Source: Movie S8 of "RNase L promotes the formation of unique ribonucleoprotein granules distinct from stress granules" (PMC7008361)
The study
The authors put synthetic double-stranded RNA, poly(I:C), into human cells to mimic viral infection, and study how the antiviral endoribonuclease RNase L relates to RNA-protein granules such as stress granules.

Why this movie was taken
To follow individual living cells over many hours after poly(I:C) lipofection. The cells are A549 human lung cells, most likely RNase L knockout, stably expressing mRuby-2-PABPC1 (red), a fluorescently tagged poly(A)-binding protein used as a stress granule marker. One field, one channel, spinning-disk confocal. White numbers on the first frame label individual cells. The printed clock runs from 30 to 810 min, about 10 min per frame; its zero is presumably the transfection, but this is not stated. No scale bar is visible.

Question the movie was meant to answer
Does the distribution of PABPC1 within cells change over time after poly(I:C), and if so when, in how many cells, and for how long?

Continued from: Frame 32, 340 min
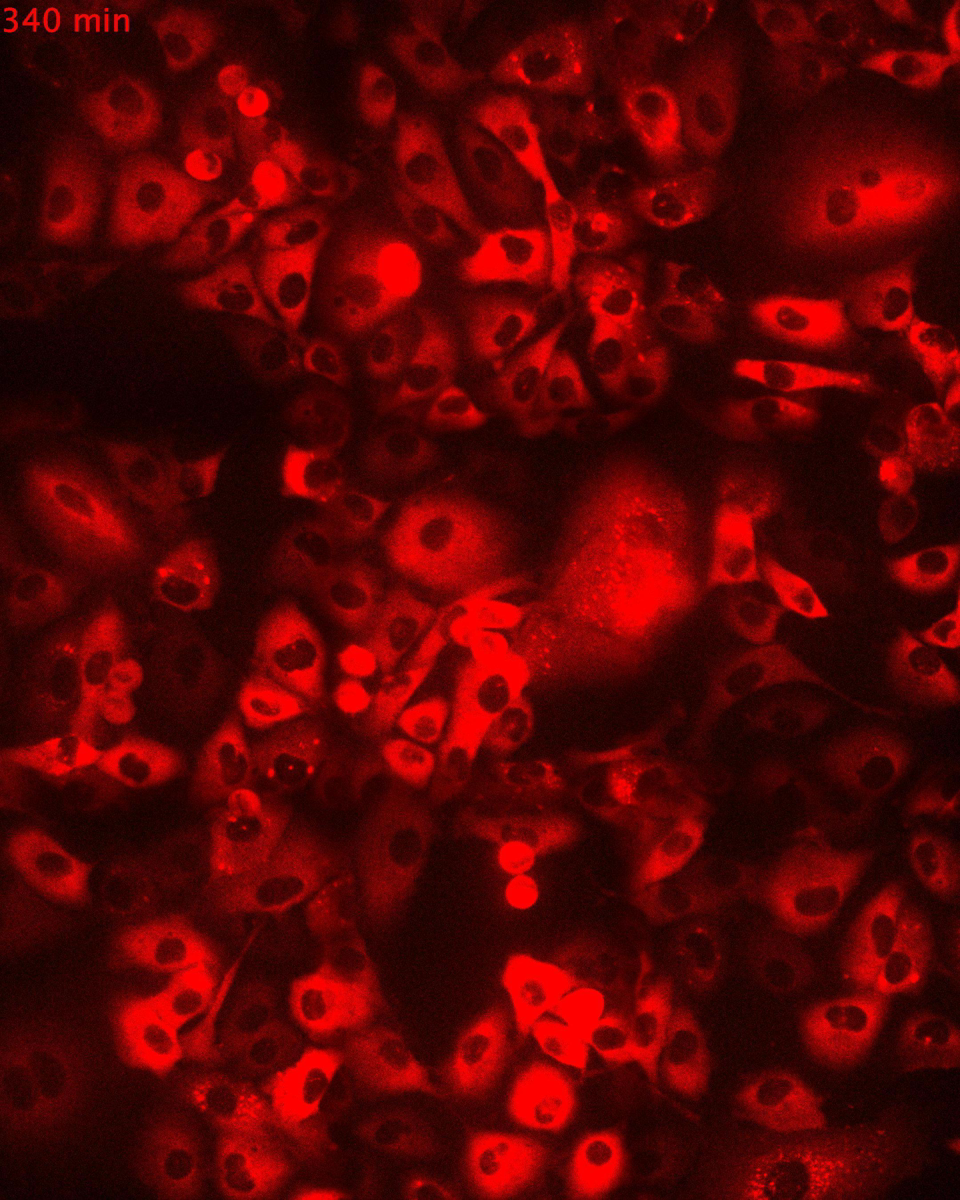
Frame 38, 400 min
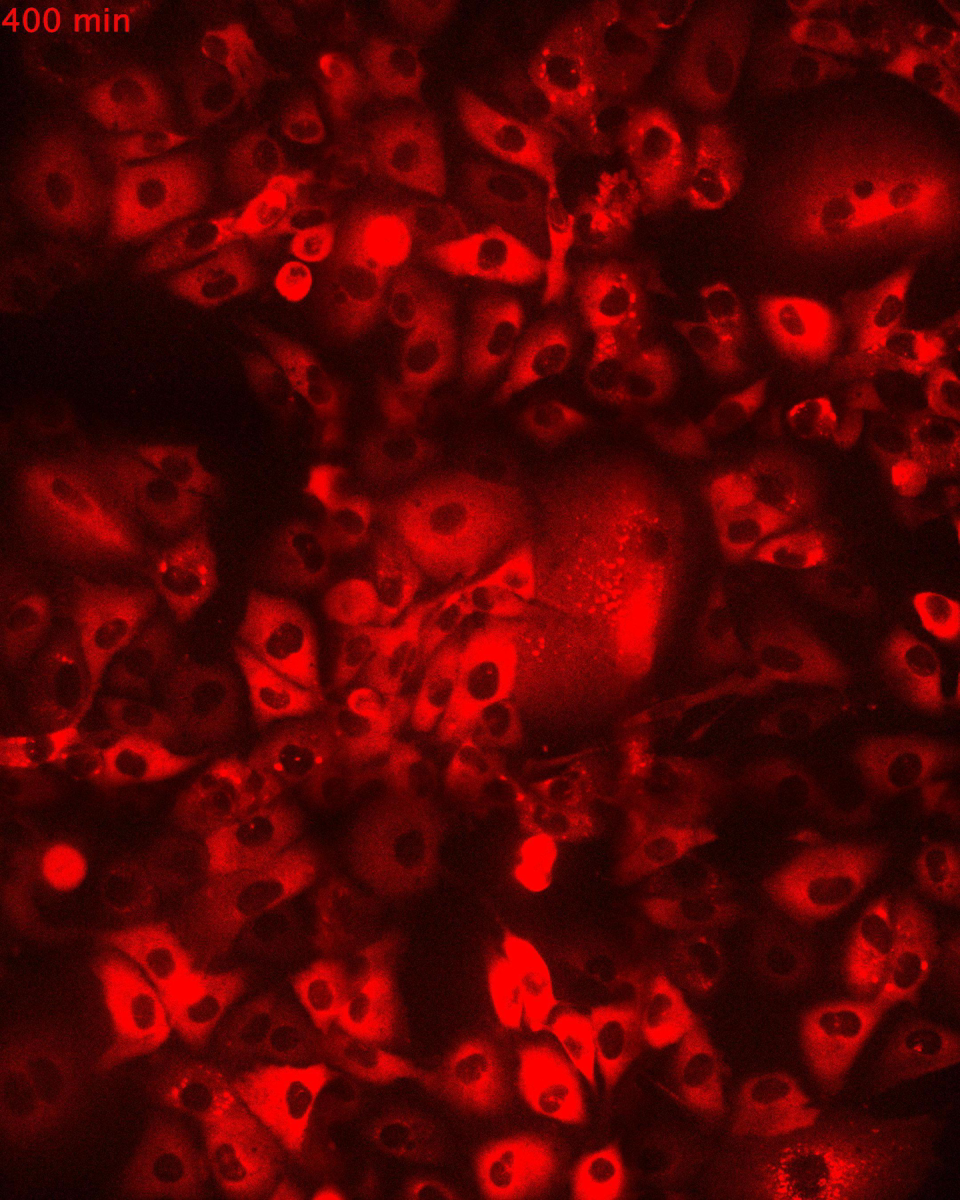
Stress granules are persisting and still forming. As the bright, thick region of the giant binucleate cell shifts to one side, PABPC1 foci stand out again over its centre from 360-370 min and remain through 400 min, which confirms that thickness had been hiding them. Its granules have now lasted about 140 min, which suggests continuing translational repression. A granular cell near the top edge now carries fewer, larger foci, consistent with coarsening.

A bright spindle-shaped cell to the upper right of the giant cell, smooth at 340-350 min, contracts by 360-370 min and becomes granular by 380-400 min, so strong reporter expression need not hide assembly. A cell above the giant cell now looks ragged and blebbed, possibly dying. Intact granular cells keep largely dark nuclei, still without visible diffuse PABPC1 import.

Meanwhile a smooth cell in the upper left rounds up and divides by 390 min, and another at the left rounds up, so many cells remain below threshold.

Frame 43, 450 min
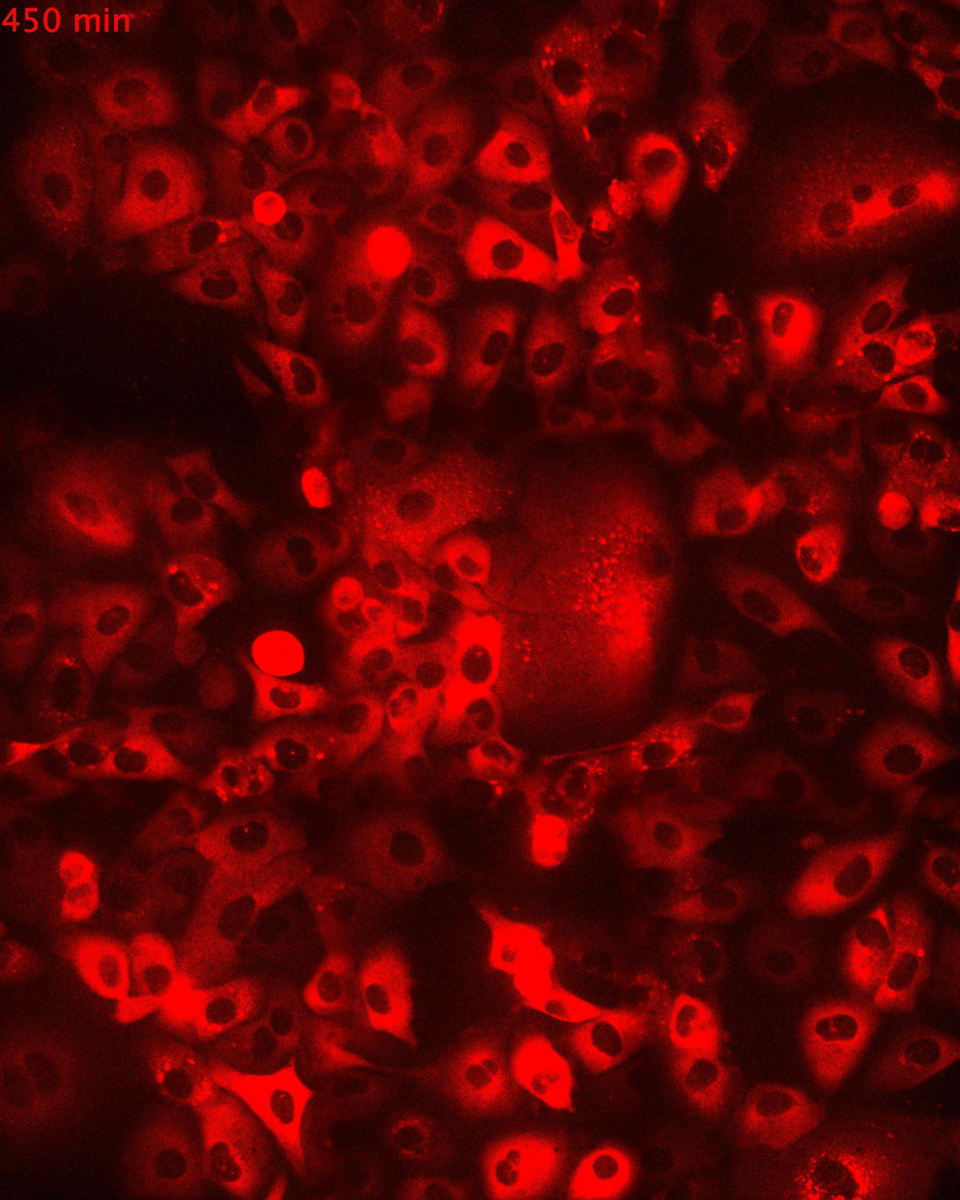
A new wave of stress granule assembly reaches three very large cells almost at once. The broad cell beside the central giant cell keeps PABPC1 smooth until about 440 min, then fills with fine foci around its nucleus and out to its edges by 450 min. The giant cell at the upper right and a large cell at the far upper left, both smooth at 440 min, are also finely speckled at 450 min. All three resemble the central cell's onset at 260 min, fitting cooperative condensation once eIF2α phosphorylation crosses a threshold. Contact with a responder evidently did not impose the same timing, as the adjoining cell lagged by about three hours. The coincidence between distant cells could be chance, or a shared secreted signal such as interferon raising PKR, which is a guess.

The central giant cell still holds prominent granules after about 190 min, so repression probably continues there. Below it to the left, a granular cell compacts around coarse foci, possibly from stress. The blebbed cell shrinks to clumps, which supports death. Intact granular cells keep PABPC1-poor nuclei.

Smooth cells still divide: the left-hand sphere splits by 420 min, and a bright cell left of centre rounds up by 440 min.

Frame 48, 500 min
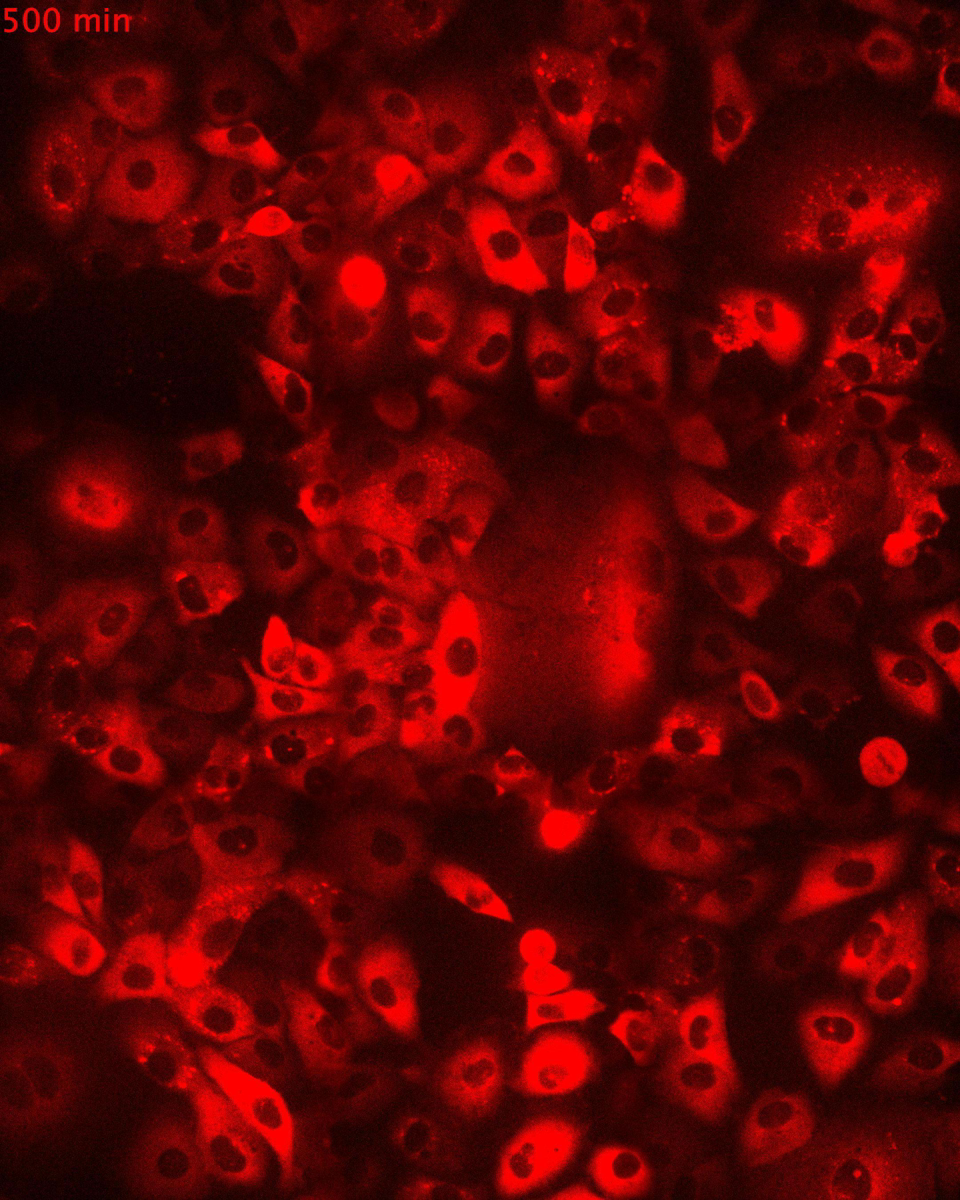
Stress granule assembly keeps recruiting cells, and the 450 min wave is maturing. In the upper-right giant cell, fine PABPC1 specks become larger, brighter foci around its nuclei by 490-500 min, repeating the coarsening seen in the central giant cell. The large upper-left cell coarsens too, its foci gathering around the nucleus by 480-500 min, while the broad cell keeps finer foci. A cell at the lower left becomes clearly granular by about 470-500 min. Sustained eIF2α phosphorylation probably keeps feeding untranslated mRNPs into these condensates, and granular cells still show PABPC1-poor nuclei.

Disassembly seems to begin in older responders. The large lower-right cell loses its perinuclear foci between about 480 and 500 min while its nucleus stays sharply in focus, which argues against a focus artefact; one bright spot remains inside the nuclear outline. In the central giant cell only a few foci are left at 500 min, even in its thin flank. Falling eIF2α phosphorylation could explain both, but PABPC1 alone cannot show it. A ragged, blebbed mass beside a bright cell at 500 min suggests cell death, although its cell of origin is unclear.

The bright cell left of centre divides by 470 min, and another, at the right, rounds up with a metaphase-like plate.

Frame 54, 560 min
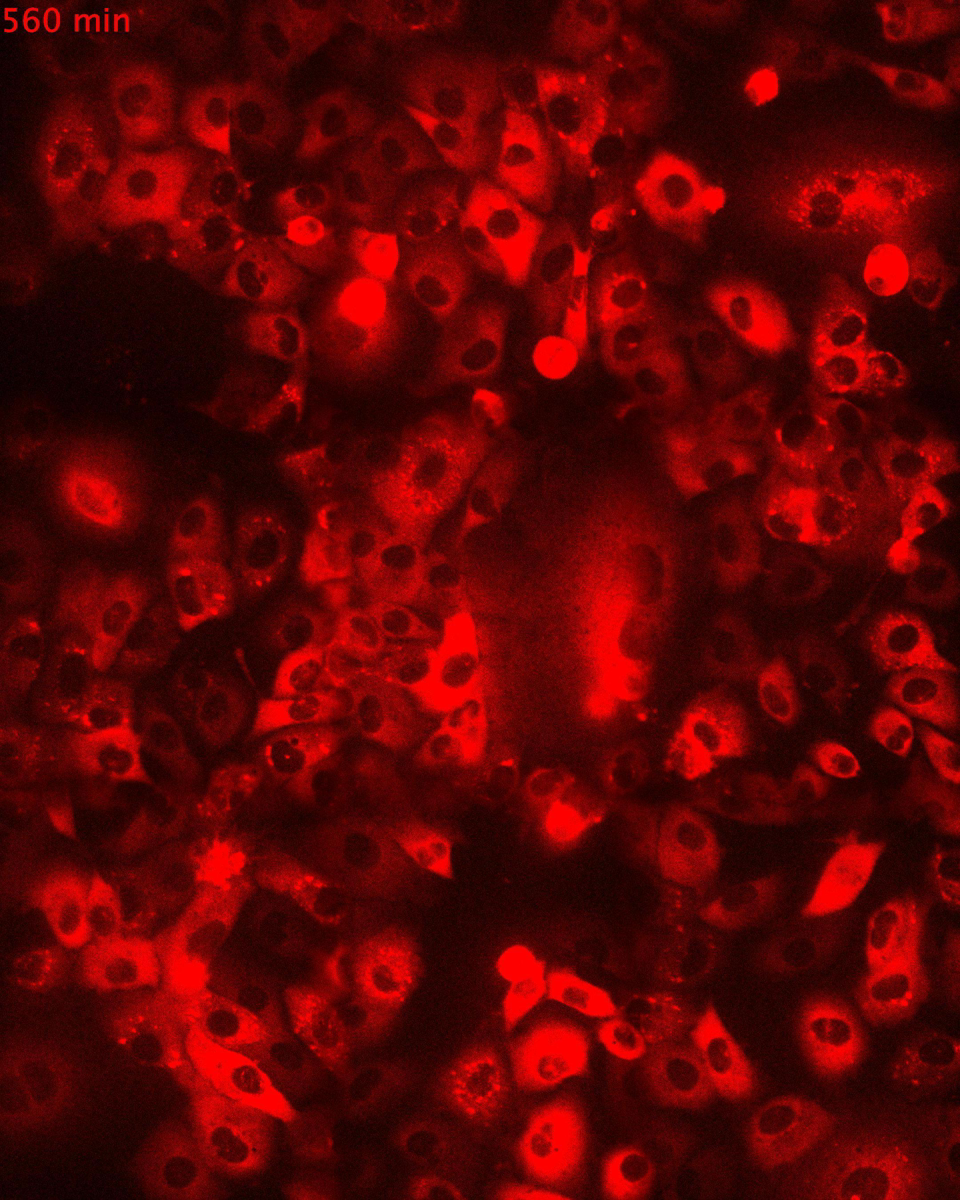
Stress granule assembly is still recruiting cells while older granules mature or disappear. In the broad cell beside the central giant, fine PABPC1 foci become larger and brighter around the nucleus, repeating the coarsening seen in both giants. Previously smooth or weakly marked cells, including one left of the central cluster and two in the lower left, become clearly granular by 560 min. Their staggered onset still fits separate eIF2α-phosphorylation thresholds, and their nuclei remain PABPC1-poor. The central giant has no distinct foci from about 510-520 min, some 250 min after onset. Its thick cytoplasm could hide a few, but the thin flank where foci once stood out is also smooth, so disassembly is likely.

Some cells are probably dying. A spindle-shaped cell near the upper right, granular until its foci faded at about 490-500 min, stays smooth for some 40 min and then collapses abruptly into a blebbed body at 550 min. Losing granules therefore did not mean lasting recovery in this cell. A ragged mass also condenses in the lower left by 530 min.

The metaphase-like cell divides by 510-520 min and its daughters spread, while a smooth cell above the central giant rounds up from 540 min, probably entering mitosis.

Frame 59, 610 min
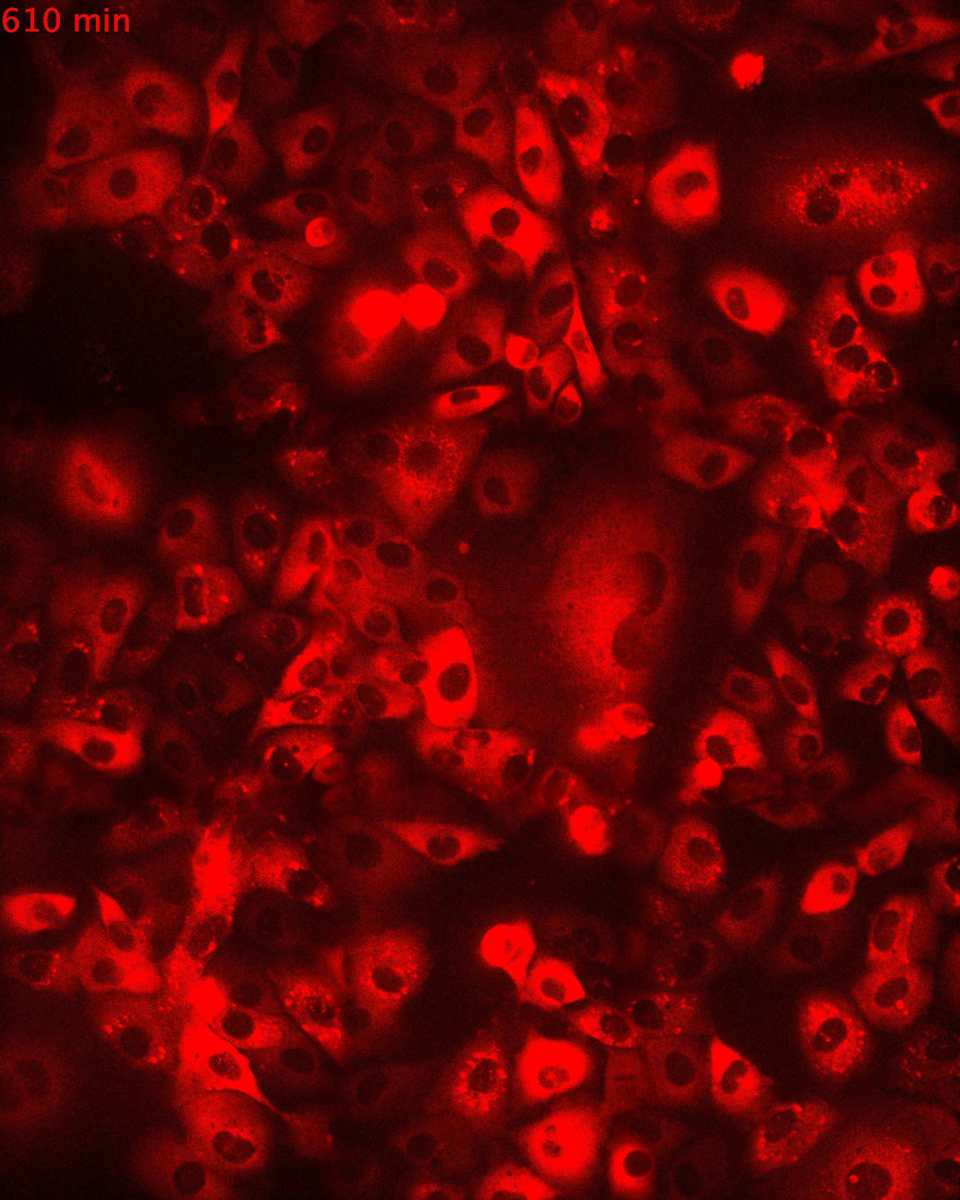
Stress granules now dissolve in some cells while still forming in others. The granular cell in the upper left keeps PABPC1 foci through about 580 min, has only faint ones at 590-600 min and is smooth at 610 min, roughly 150 min after their onset. The central giant is now more convincing too: its cytoplasm thins and both nuclei stand out sharply, yet no foci return. PP1 may be dephosphorylating eIF2α and returning mRNPs to translation, though PABPC1 alone cannot show this. Induced GADD34 is one partner that directs PP1 to eIF2α, but the largely constitutive CReP does so as well (PMC10743859), so dissolving granules do not show that GADD34 is present and cannot separate the single from the double knockout.

Elsewhere, smooth cells below and to the right of the giant become granular by 590-600 min, and the upper-right giant retains its foci. PABPC1 stays low in these cells' nuclei.

The rounded cell above the central giant divides by 570 min, and a metaphase cell at the lower right by 580 min. The collapsed upper-right spindle stays compact, supporting death.

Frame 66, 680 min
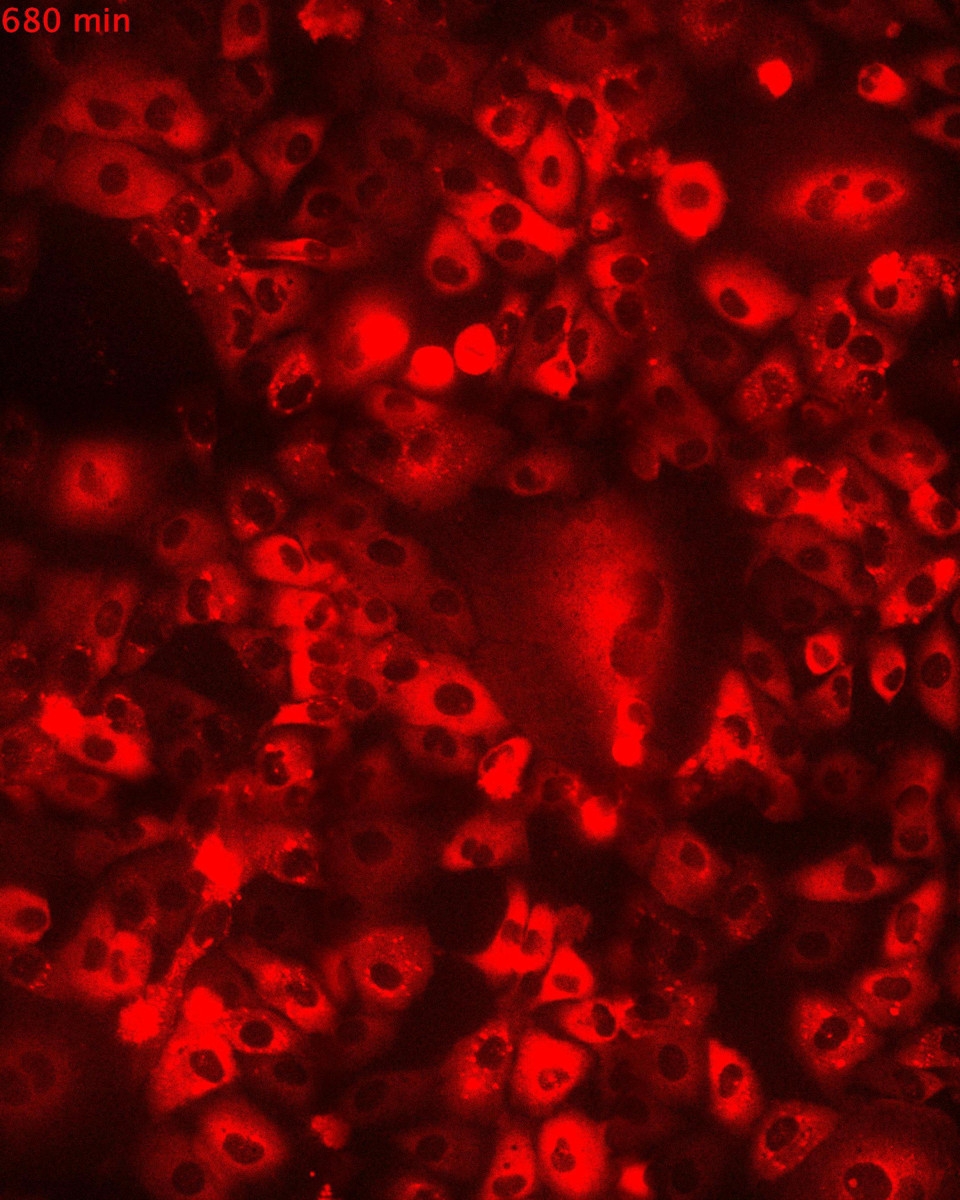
Stress granule disassembly now reaches the upper-right giant cell. Its PABPC1 foci are distinct through 640 min, weaken at 650-660 min and give way to smooth cytoplasm by 670-680 min, roughly 200 min after onset. Its nuclei stay sharp, which argues against a simple loss of focus, although its more compact, brighter cytoplasm could hide small foci. The central giant also remains smooth, strengthening the case for disassembly there. Falling eIF2α phosphorylation, through less PKR activity or more PP1 activity, would return mRNPs to translation.

Recovery is not synchronous. The broad granular cell above and to the left of the central giant keeps its foci, and a weakly speckled cell to the giant's upper right becomes strongly granular by 650-680 min. Granular cells' nuclei stay PABPC1-poor.

A smooth cell beside the long-round pair rounds up by 670 min and shows a metaphase-like plate at 680 min. A bright binucleate cell below the upper-right giant turns ragged and blebbed from 640 min, probably dying without having shown granules; it had spread from a rounded state with two nuclei by about 590 min, perhaps after failed cytokinesis.

